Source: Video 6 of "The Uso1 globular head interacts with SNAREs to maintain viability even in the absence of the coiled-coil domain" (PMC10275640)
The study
The authors use genetics, biochemistry and live imaging in the filamentous fungus Aspergillus nidulans to study Uso1, a protein acting in traffic between the endoplasmic reticulum and the Golgi. In fungi the Golgi is generally not stacked, so individual cisternae can be resolved by wide-field fluorescence microscopy.

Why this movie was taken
It is one of a set of two-colour recordings pairing Uso1 with markers of different Golgi compartments. A living hypha expresses Uso1-GFP (green) and Sec7-mCherry (red), both tagged at their own genes. Sec7 is an ARF1 activator used as a marker of the late Golgi (trans-Golgi network, TGN). Yellow means red and green signal in the same pixels. Single merged panel. The caption calls it a 4D (x, y, z, t) series; how z is displayed is not stated. The printed clock runs from 00.000 to 29.000 without a unit; the caption gives 1 frame per minute, so it is read as minutes. Scale bar 10 µm. The hyphal tip is not labelled.

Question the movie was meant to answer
How are the Uso1 and Sec7 signals distributed relative to each other in the hypha over time?

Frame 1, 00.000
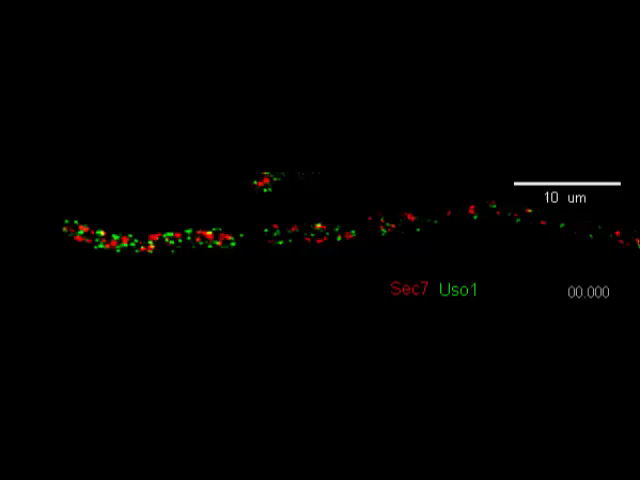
The hypha secretes through a Golgi made of separate cisternae scattered in its cytoplasm, and at this moment its Uso1 and Sec7 sit mostly on different structures. From other work, Uso1 is a long coiled-coil tether that acts with Rab1 to capture ER-derived COPII vesicles at the early Golgi and promote SNARE-driven fusion. Sec7 activates ARF1 on the TGN, where cargo is packed into carriers. Cisternae are thought to mature, shedding early proteins and acquiring late ones, so the two markers should label opposite ends of a cisterna's life.

The frame fits that division: Uso1 forms many small puncta, whereas several Sec7 structures are larger, and the two lie intermingled along the same stretch of hypha, often side by side. Early and late cisternae are therefore separate without being sorted into different regions. A few spots carry both signals; these could be cisternae in transition, or neighbours too close to resolve, particularly if z is projected.

Both compartments are densest toward one end of the hypha and sparser farther along, which probably marks the tip-proximal region, though the tip is unlabelled. The movie will test whether this segregation persists. What it can say about maturation depends on the interval. TGN cisternae here last about 2 min [PMC5880334], and Uso1 stayed about 38 s on one cisterna in a companion recording, so one frame per minute would probably be too coarse. Another companion prints seconds in this same clock format, however, so the interval may be one second.

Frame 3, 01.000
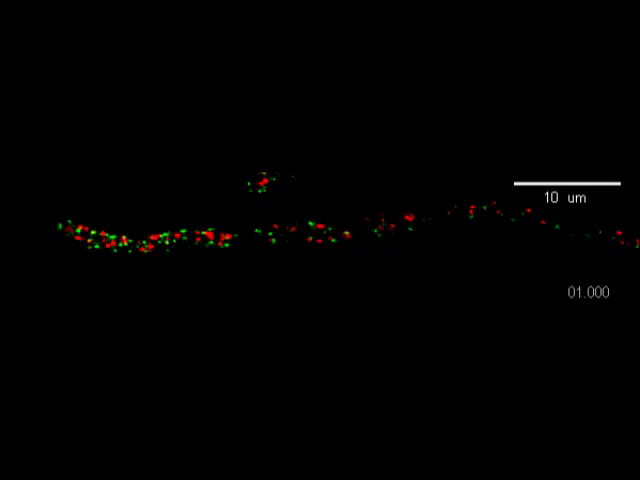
The Golgi keeps its organisation over this interval: Uso1 and Sec7 still sit mostly on separate, intermingled structures, and neither compartment has moved into a region of its own. Many Sec7-bearing TGN cisternae are recognisable in nearly the same places, including large ones in the sparser stretch, so this cytoplasm is not carrying them far. Since Uso1 can leave a cisterna of this fungus within about 40 s, as in the companion recording, so little rearrangement suggests that one clock unit is nearer a second than a minute.

The Uso1 puncta keep their arrangement but sit about 0.5–0.65 µm farther toward the crowded end, by nearly the same amount along the whole hypha and in the neighbouring one, while Sec7 does not shift. Coordinated transport of early cisternae alone is unlikely; a shift between the two recorded channels is more plausible. It separates one formerly double-labelled spot midway along the hypha and creates another nearby, so neither need reflect maturation. Which alignment is correct is unknown, so overlap on a half-micrometre scale stays uncertain. The advance of Uso1 at the end is not evidence of tip growth.

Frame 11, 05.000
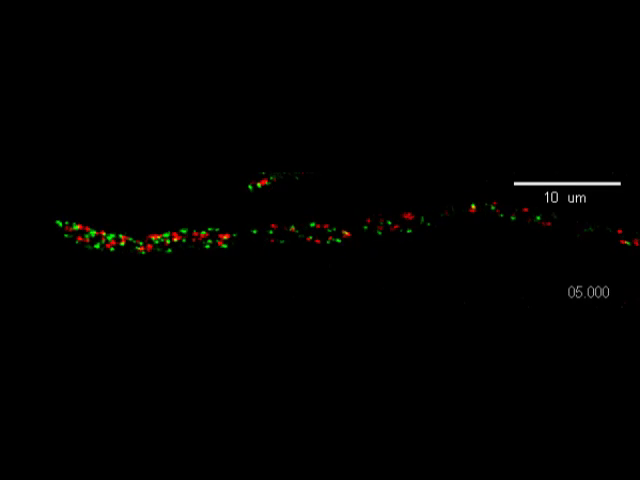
The Golgi remodels locally while its overall layout holds: Uso1 and Sec7 remain on mostly separate, intermingled structures. In the crowded region, a large Sec7-positive TGN patch breaks up into smaller spots, while another Sec7 spot nearby becomes larger. Midway along the hypha, where neighbours are sparse, a Sec7 bar about 1 µm long divides more cleanly into two spots about 0.8 µm apart. Fragmentation, regrouping of small elements or uneven Sec7 loss could each explain this; I cannot see Sec7 replacing Uso1 on a followed cisterna.

At the bend in the sparse stretch, a Uso1 punctum lies about 0.6 µm to one side of a Sec7 structure until 03.000, overlaps it at 04.000, and sits over its other side at 05.000. The overlap therefore arises by a separate early element coming up against an existing TGN element. That is contact between neighbours rather than conversion, and the opposite of the maturation order.

Several spots of both markers recur in place throughout. The Uso1 pattern changes from frame to frame about as much as in a companion Uso1 recording over one second, so the clock probably counts seconds. At about 1 µm/min [PMC5880334], a tip would then advance less than 0.1 µm here, so the lack of visible advance at the crowded end does not mean slow growth.

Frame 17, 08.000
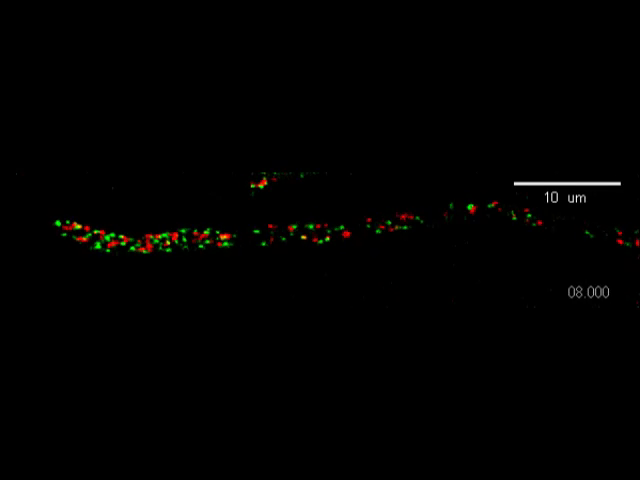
The two Golgi compartments stay separate and intermingled while contacts between them change, and most double-labelled spots behave like neighbours rather than cisternae converting. At the bend, the spot that carried both markers now resolves into Uso1 beside Sec7; neither replaces the other, so close apposition remains the better reading. Midway along the hypha, a Sec7 patch that overlapped Uso1 at 05.000 is almost purely Sec7 by 08.000. That is the order maturation predicts, but the frames between show a Uso1 punctum moving off its edge, to about 0.8 µm away, while the Sec7 patch stays. Nearby, a spot first dominated by Sec7 gains Uso1, the reverse order, which suggests chance overlap.

In the crowded region, the TGN regroups: upper and lower Sec7 patches enlarge and appear joined by 08.000. Fusion, clustering or fresh Sec7 recruitment between them could do this, and wide-field resolution cannot distinguish these.

The crowded end makes no net advance; over a few seconds none would be expected, so this says nothing about growth.

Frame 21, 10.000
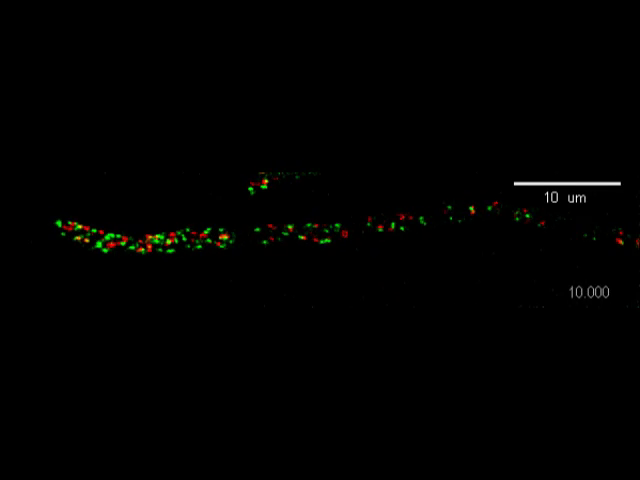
The Golgi keeps Uso1 and Sec7 in separate, intermingled compartments while individual TGN cisternae change shape. Midway along the hypha, a solid Sec7 patch enlarges slightly and by 10.000 becomes a ring about half a micrometre across. Because Sec7 sits on the membrane surface, this could be a curved or fenestrated cisterna, or several small elements around a gap. No Uso1 replaces the lost centre.

In the crowded region, the joined Sec7 patches thin and partly separate, so their joining looks like brief clustering rather than lasting fusion. Many Sec7 structures also look smaller or dimmer; Sec7 leaving membranes, focus change or mCherry bleaching could contribute.

Contacts again change without clear conversion. Near the bend, a touching Uso1–Sec7 pair separates, as neighbours would. At the rear of the crowded region, a Sec7 patch keeps its overlap with Uso1, whose share rises slightly, which is not the order expected for maturation. The crowded end still does not advance.

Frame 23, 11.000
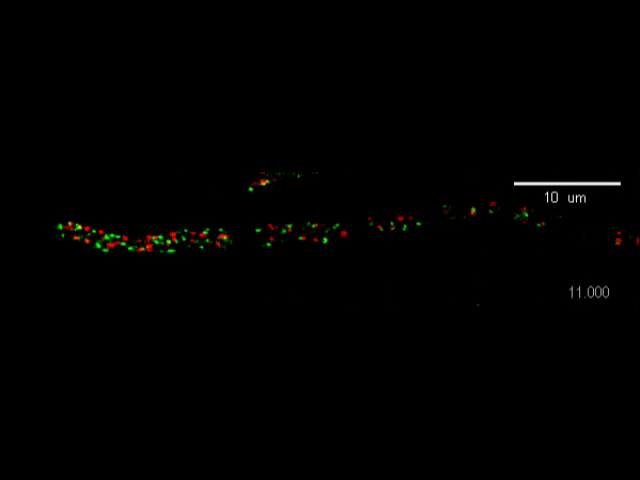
The Golgi barely changes over this interval: Sec7-bearing TGN cisternae recur in nearly the same places, and Uso1 puncta largely keep their arrangement around them. The clearest change is midway along the hypha, where the Sec7 ring fills back into a compact spot. The gap therefore lasted no more than about one recorded interval, which argues against my suggestion of a stable fenestrated cisterna; a brief change in shape, tilt or focus, or regrouping of small elements, fits better.

In the crowded region, a merged Uso1 patch resolves into separate puncta, probably neighbouring early cisternae moving slightly apart. On two Sec7 patches at its lower edge, the Uso1 share falls while Sec7 persists. Maturation predicts that order, but Uso1 lies at their margins, so a neighbour moving away would look the same.

Several Uso1 puncta near the bend and beyond also fade, possibly through lost Uso1 or a focus change. The crowded end still does not advance.

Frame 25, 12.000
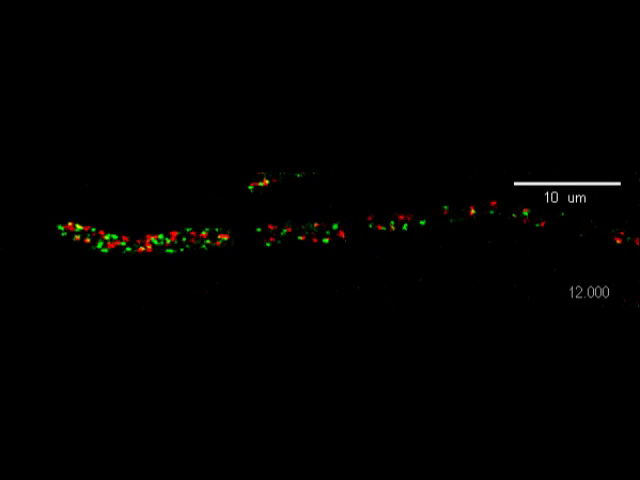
The Golgi keeps the same separate, intermingled arrangement, and the apparent step towards maturation in my last note reverses. On the two Sec7 patches at the lower edge of the crowded region, the Uso1 share rises again while Sec7 persists. Their earlier loss of Uso1 therefore probably reflected a neighbouring early cisterna shifting in position or focus, rather than a cisterna shedding its early identity.

The upper and lower TGN patches there are bridged by Sec7 again. Joining, separating and rejoining fits clustered elements making intermittent contact better than lasting fusion, although renewed Sec7 recruitment between them remains possible.

Further toward the crowded end, one Uso1 punctum gains Sec7 signal. Maturation predicts that order, but a weak Sec7 spot already lay beside it, so overlap is equally plausible. Some Uso1 puncta near the bend brighten again, favouring temporary fluctuation or focus change over permanent Uso1 loss. The crowded end still does not advance.

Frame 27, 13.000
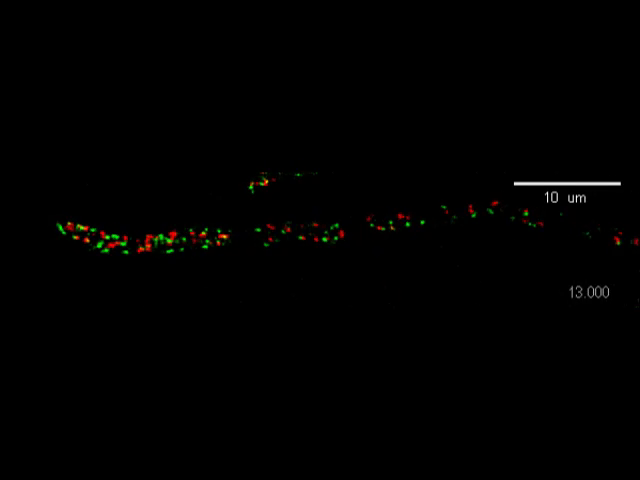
The Golgi again holds its layout, and double-labelled spots mostly come apart rather than convert. At the bend, a spot that carried both markers now shows Sec7 with a Uso1 punctum just beside it, as closely apposed early and late cisternae would.

On the two Sec7 patches at the lower edge of the crowded region, the Uso1 share drops once more, having fallen and recovered over the last two intervals. That back-and-forth fits a neighbouring Uso1 structure shifting slightly in position or focus, not one-way maturation.

The Sec7 bridge there persists and now forms a continuous column. The TGN cluster can therefore stay joined across an interval, although this still does not show membrane fusion. Its side arm has narrowed, and the adjoining curved Uso1 structure has dimmed and changed shape. Nearby, a Uso1 punctum appears about 0.4 µm from its earlier place, probably through local movement, though replacement is possible. The crowded end still does not advance.

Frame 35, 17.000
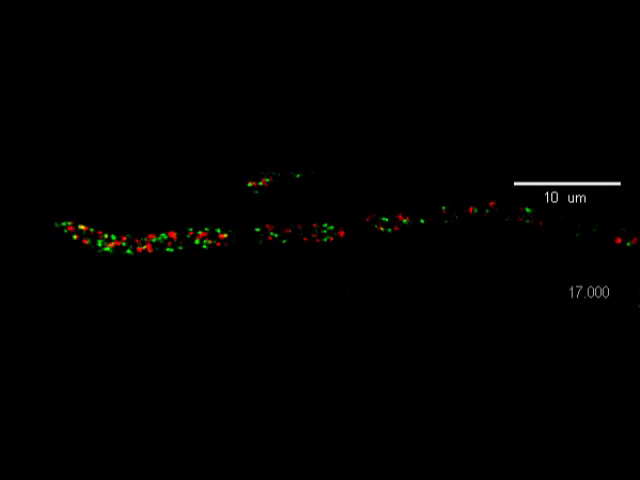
The Golgi keeps its separate, intermingled compartments, but one Uso1-bearing element probably makes a rapid move. At 13.000 a Uso1 punctum overlaps a weak Sec7 spot in the rear half of the crowded region. By 14.000 the Sec7 spot remains without it, and a Uso1 streak nearly 2 µm long lies along the hyphal axis behind it. From 15.000 a compact Uso1 structure sits at the far end of the streak and stays there. An early cisterna travelling along a cytoskeletal track, smeared during acquisition, would explain this sequence; a transient tubule that retracts, or puncta briefly lined up, could too. If it is transport, it runs away from the crowded end, and Uso1 left that Sec7 spot by moving rather than by maturation.

The Sec7 column weakens in its middle and has largely parted into upper and lower patches by 16.000, again favouring clustering over lasting fusion. Most other structures hold their places, and the crowded end makes no net advance.

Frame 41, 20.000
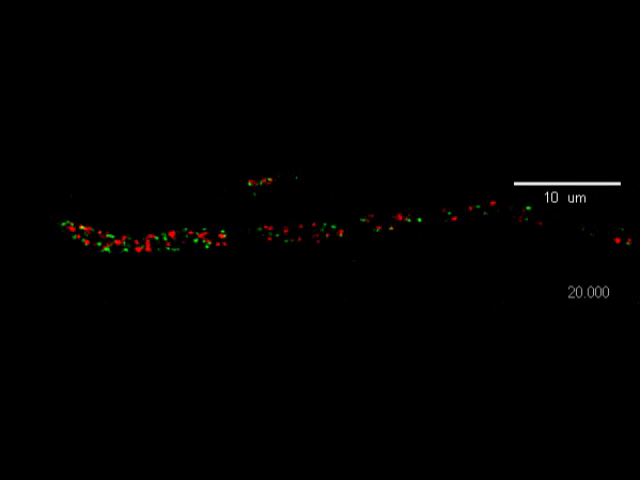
The Golgi keeps its separate, intermingled compartments, while TGN elements rearrange within them. In the crowded region, Sec7 reconnects the upper and lower patches into a column by 18.000, and the join lasts through 20.000. That persistence weakens my emphasis on brief contact: a continuous membrane is possible, though tightly packed elements would look the same. Next to it, a Sec7 structure about 1.6 µm long concentrates its signal into a compact patch at its rearward end by 20.000, leaving a weak tail. Contraction, separation or uneven Sec7 loss could do this.

In the sparse stretch, a Sec7 patch beside Uso1 draws out into a streak at 18.000. A compact Sec7 spot then sits more than a micrometre closer to the crowded end, while a weaker one stays behind. This suggests a TGN element splitting and moving, though replacement is possible.

Uso1 dims throughout the hypha at 18.000 and partly recovers, so fading Uso1 at double-labelled spots there is poor evidence of maturation. The crowded end does not advance.

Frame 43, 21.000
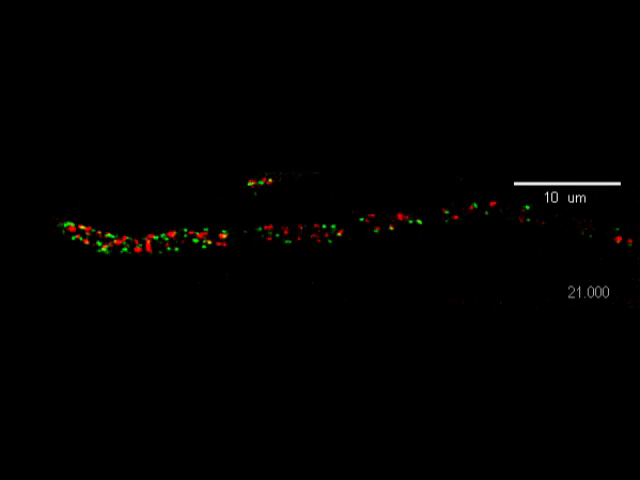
The Golgi holds its separate, intermingled arrangement, and the small changes are mostly in how closely its elements touch. Near the crowded end, neighbouring Uso1 puncta draw into a continuous arc capping a Sec7 patch that has not moved. Early cisternae coming together, or a slight brightening of Uso1 between them, could make this arc; it does not show that the early and late membranes are connected.

A little farther back, an elongated Uso1 structure gains Sec7 overlap at one end. Maturation predicts this order, but a weak Sec7 spot already adjoined that end, so a neighbour brightening or shifting onto it is as likely. A Uso1 punctum at the edge of another Sec7 patch now overlaps it instead, again without either marker replacing the other.

The TGN column further back stays joined, supporting a lasting association, whether one membrane or a tight cluster. The crowded end still does not advance.

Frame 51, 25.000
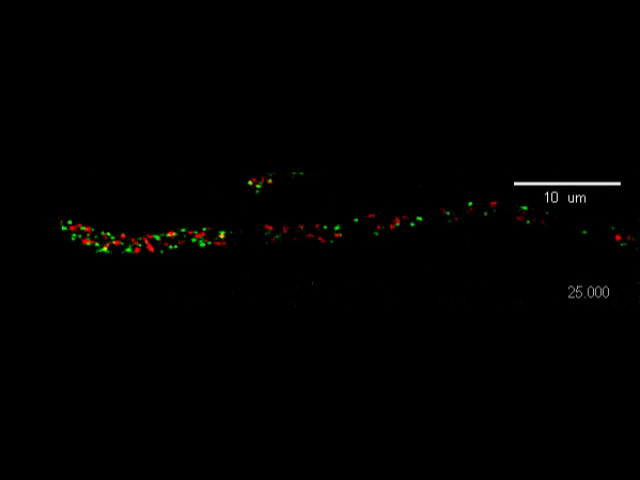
The Golgi keeps its two compartments separate and intermingled, while one TGN patch steadily acquires more Uso1. At the rear of the crowded region, a Sec7 patch that was mainly Sec7 at 21.000 carries the two markers at nearly equal strength by 25.000, and Sec7 does not leave. Early signal increasing on a late element is the reverse of maturation. A Uso1 punctum lies directly against it, so another early element settling onto the patch is likelier, though one compartment receiving Uso1 cannot be excluded.

The Sec7 column sends a brief bridge from its base to a neighbouring patch at 22.000, lost by 23.000. Its upper part thins at 24.000, and by 25.000 the column is a slanted rod. A continuous TGN membrane or a held cluster could tilt like this, but uneven Sec7 gain and loss could reshape it too.

A Uso1 patch toward the crowded end keeps its Sec7-overlapping corner throughout, with neither marker taking over, so close apposition fits better than conversion. The Uso1 arc I described at 21.000 loosens into separate puncta, so it was probably a temporary gathering of early cisternae.

In the sparse stretch, a large Sec7 patch becomes smaller, weaker spots, through fragmentation, Sec7 loss or focus change. The crowded end still does not advance.

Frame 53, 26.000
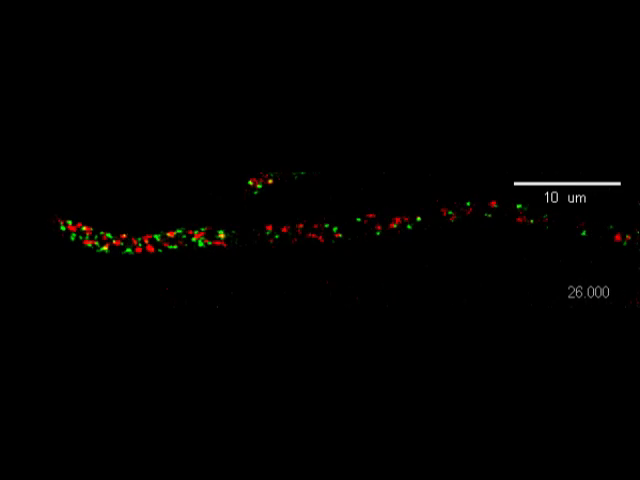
The Golgi holds its two-compartment layout, and the Sec7 column stays joined only through a narrow waist. Its lower end has gathered into a compact patch and its upper part is weaker, but Sec7 between them is nearly as strong as at 25.000, so the two have not parted. This shape fits two TGN elements held in contact at least as well as one continuous membrane.

Nearer the crowded end, most Uso1 puncta and Sec7 patches recur almost in place. One Uso1 punctum that carried some Sec7 signal loses it and remains Uso1-only, the reverse of the order expected for maturation. Another elongates and now touches the end of a neighbouring Sec7 bar. Both changes suggest shifting contacts between separate early and late cisternae. One structure there keeps strong overlap of both markers, and so does the patch at the rear of the crowded region, so genuine intermediates remain possible. The crowded end makes no clear advance.

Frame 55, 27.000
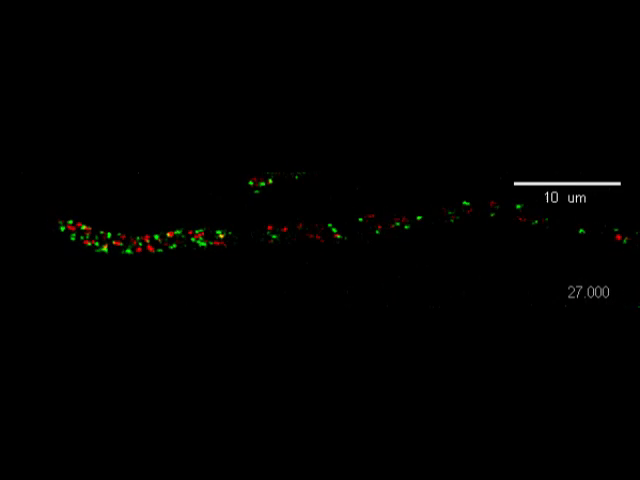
The Golgi keeps its layout, but Sec7 signal falls by nearly half along the whole hypha while Uso1 barely changes. TGN cisternae all releasing Sec7 at once is unlikely, and a focus change should have dimmed Uso1 as well, so a change in Sec7 detection or display is likelier. Sec7 fading at any single spot is therefore weak evidence of turnover.

The TGN column parts in its middle, yet its lower patch stays about as bright as before, so its separation is probably more than general dimming. Two elements losing contact fits this better than one continuous membrane.

In the crowded region, a Sec7 bar about a micrometre long becomes two spots with Uso1 against their lower side. The TGN element may have divided, or a thin connection may have dropped below detection. Nearby, a Sec7 patch loses its overlapping Uso1, and a separate Uso1 punctum lies about 0.5 µm away; this could be a neighbour moving off, though replacement is possible.

The strongly double-labelled structure I kept as a possible intermediate retains its overlap, but Sec7 is concentrated at its upper end and Uso1 at its base. Apposed cisternae now seem likelier, without excluding a single cisterna with separate domains. The crowded end does not advance.

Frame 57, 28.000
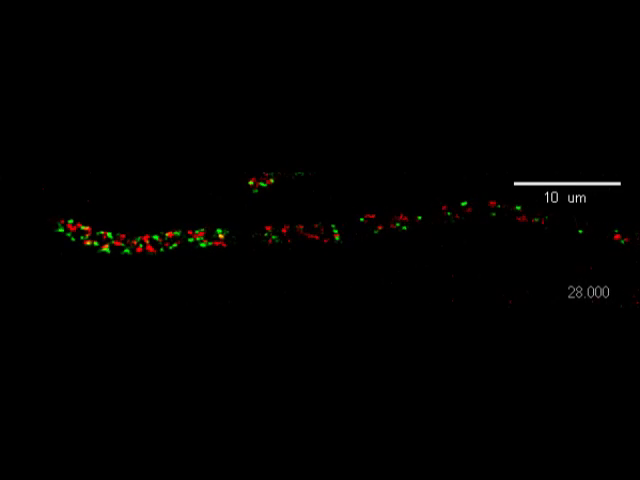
Sec7 recovers along the whole hypha, so the dip I described at 27.000 was mostly reversible. Bleaching cannot account for that recovery, and since Uso1 stays nearly level through the dip and the recovery, a change in Sec7 detection or display is likelier than TGN cisternae losing and regaining Sec7 together. Midway along the hypha, Sec7 spots now appear linked in a streak about 2 µm long, and weak Sec7 again bridges the parted column in the crowded region, but brightening alone could reveal faint connections.

In the crowded region, the two Sec7 spots from the divided bar do not rejoin: the larger now overlaps Uso1 at its centre, and the smaller is barely distinct from the adjoining Uso1 punctum. Shifts of a fraction of a micrometre suffice for this, so it need not be conversion.

In the possible intermediate, Sec7 broadens along the upper side while Uso1 persists at the base, with overlap mainly between them. This strengthens the case for apposed early and late cisternae, though one cisterna with two domains remains possible. The crowded end makes no clear advance.

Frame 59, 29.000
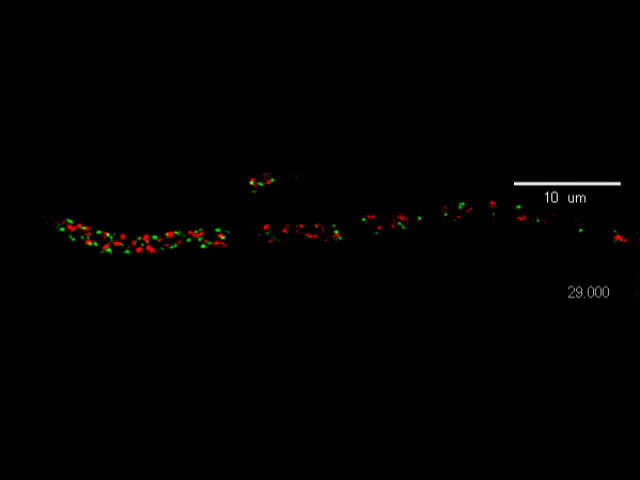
The Golgi ends the recording as it began, with Uso1 and Sec7 on mostly separate, intermingled structures. At the rear of the crowded region, the compact patch in which the two markers almost coincided resolves into a Sec7-rich part and a Uso1-rich part about a quarter of a micrometre apart. This patch has carried both markers in almost every frame since 02.000, gaining Uso1 while Sec7 stayed. A long-lasting contact between an early and a late element fits its final separation best, but some overlap remains, and one cisterna with two domains cannot be excluded. The Sec7 bar just below keeps its shape and place.

Midway along the hypha, the Sec7 streak breaks into a short bar and separate spots, favouring loosely associated TGN elements over a stable tubule. Several Uso1 puncta dim together, so their fading is weak evidence of maturation.

Over the whole recording, the two compartments neither merge nor sort into different regions. No cisterna is clearly followed from Uso1 to Sec7. If the clock counts seconds, that is unsurprising, because the recording covers only about a quarter of the 2 min that a TGN cisterna lasts here [PMC5880334]. The crowded end shows no clear advance, and about half a micrometre is all that growth at 1 µm/min would give.

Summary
The hypha runs its secretory pathway through separate Golgi cisternae. From other work, Uso1 tethers ER-derived vesicles at early cisternae, Sec7 activates ARF1 on late (TGN) ones, and cisternae are thought to mature from one to the other.

At 00.000, Uso1 puncta and often larger Sec7 patches already lie intermingled, densest toward one end, probably near the tip. This layout lasts to 29.000 while elements rearrange locally. A Sec7 patch briefly forms a ring at 10.000. A TGN cluster in the crowded region joins and parts repeatedly from 08.000, clearly parting again at 27.000, and a Uso1 element probably moves about 2.7 µm away from the crowded end between 13.000 and 15.000. About nine spots at a time carry both markers. Nearly half of them are seen at only one time point, and many change overlap in either direction, as neighbours would, but two last for about 25 time points. I could not follow any cisterna from Uso1 to Sec7. Whole-hypha dips in Uso1 (18.000) and Sec7 (27.000) each affect one marker only and partly or mostly recover, so fading is weak evidence of maturation. The crowded end makes no clear net advance.

The clock probably counts seconds. The Uso1 pattern changes per clock unit as much as a companion Uso1 recording does in about one second, and that recording prints seconds in the same format. The caption's one frame per minute disagrees.

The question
Uso1 and Sec7 occupy mostly different structures that share the same cytoplasm, and this holds throughout. In the crowded region about 15% of the Uso1-bright area overlaps Sec7 (9–22% across time points). Sliding one marker along the hypha by about 1 µm raises this to about 19%, so the overlap is no more than crowding would give, and the markers tend to sit beside each other. This fits Uso1 acting mainly before the TGN stage.

Several double-labelled spots resolve into adjacent parts, at the bend by 08.000 and 13.000 and at the rear of the crowded region at 29.000. That rear patch had held both markers since 02.000, gaining Uso1, the reverse of maturation.

The movie answers the question partly: clearly for the general segregation, not for what the overlap means. Crowding, unstated z display and a half-micrometre shift of the whole Uso1 signal against Sec7 at 01.000 prevent that; undoing the shift leaves the average overlap much the same. If the clock counts seconds, 29 s is also too short for a TGN lifetime of about 2 min [PMC5880334].

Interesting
1. Gaps nearly free of both markers interrupt the hypha. The one just behind the crowded region recurs from 00.000 to 29.000 and widens from about 2 to more than 3 µm. A nucleus or vacuole may exclude cisternae there. The gap is clear; its cause is a guess. Nuclear and vacuolar markers would test it.

2. The Sec7 pattern is much steadier than the Uso1 pattern: it keeps about as much similarity over eight clock units as Uso1 keeps over two. TGN elements may be less mobile, or may hold Sec7 longer than early ones hold Uso1. I am confident of the difference, not its cause. Checking the acquisition metadata and photobleaching single spots of each marker would separate these.

3. The probable Uso1 run (13.000–15.000) would average at least 1 µm/s if the clock counts seconds, a pace suggesting motor-driven transport. My confidence is low, because one streak could be a tubule or aligned puncta. Fast imaging with a second early-Golgi marker, with microtubules or actin disrupted, would test it.

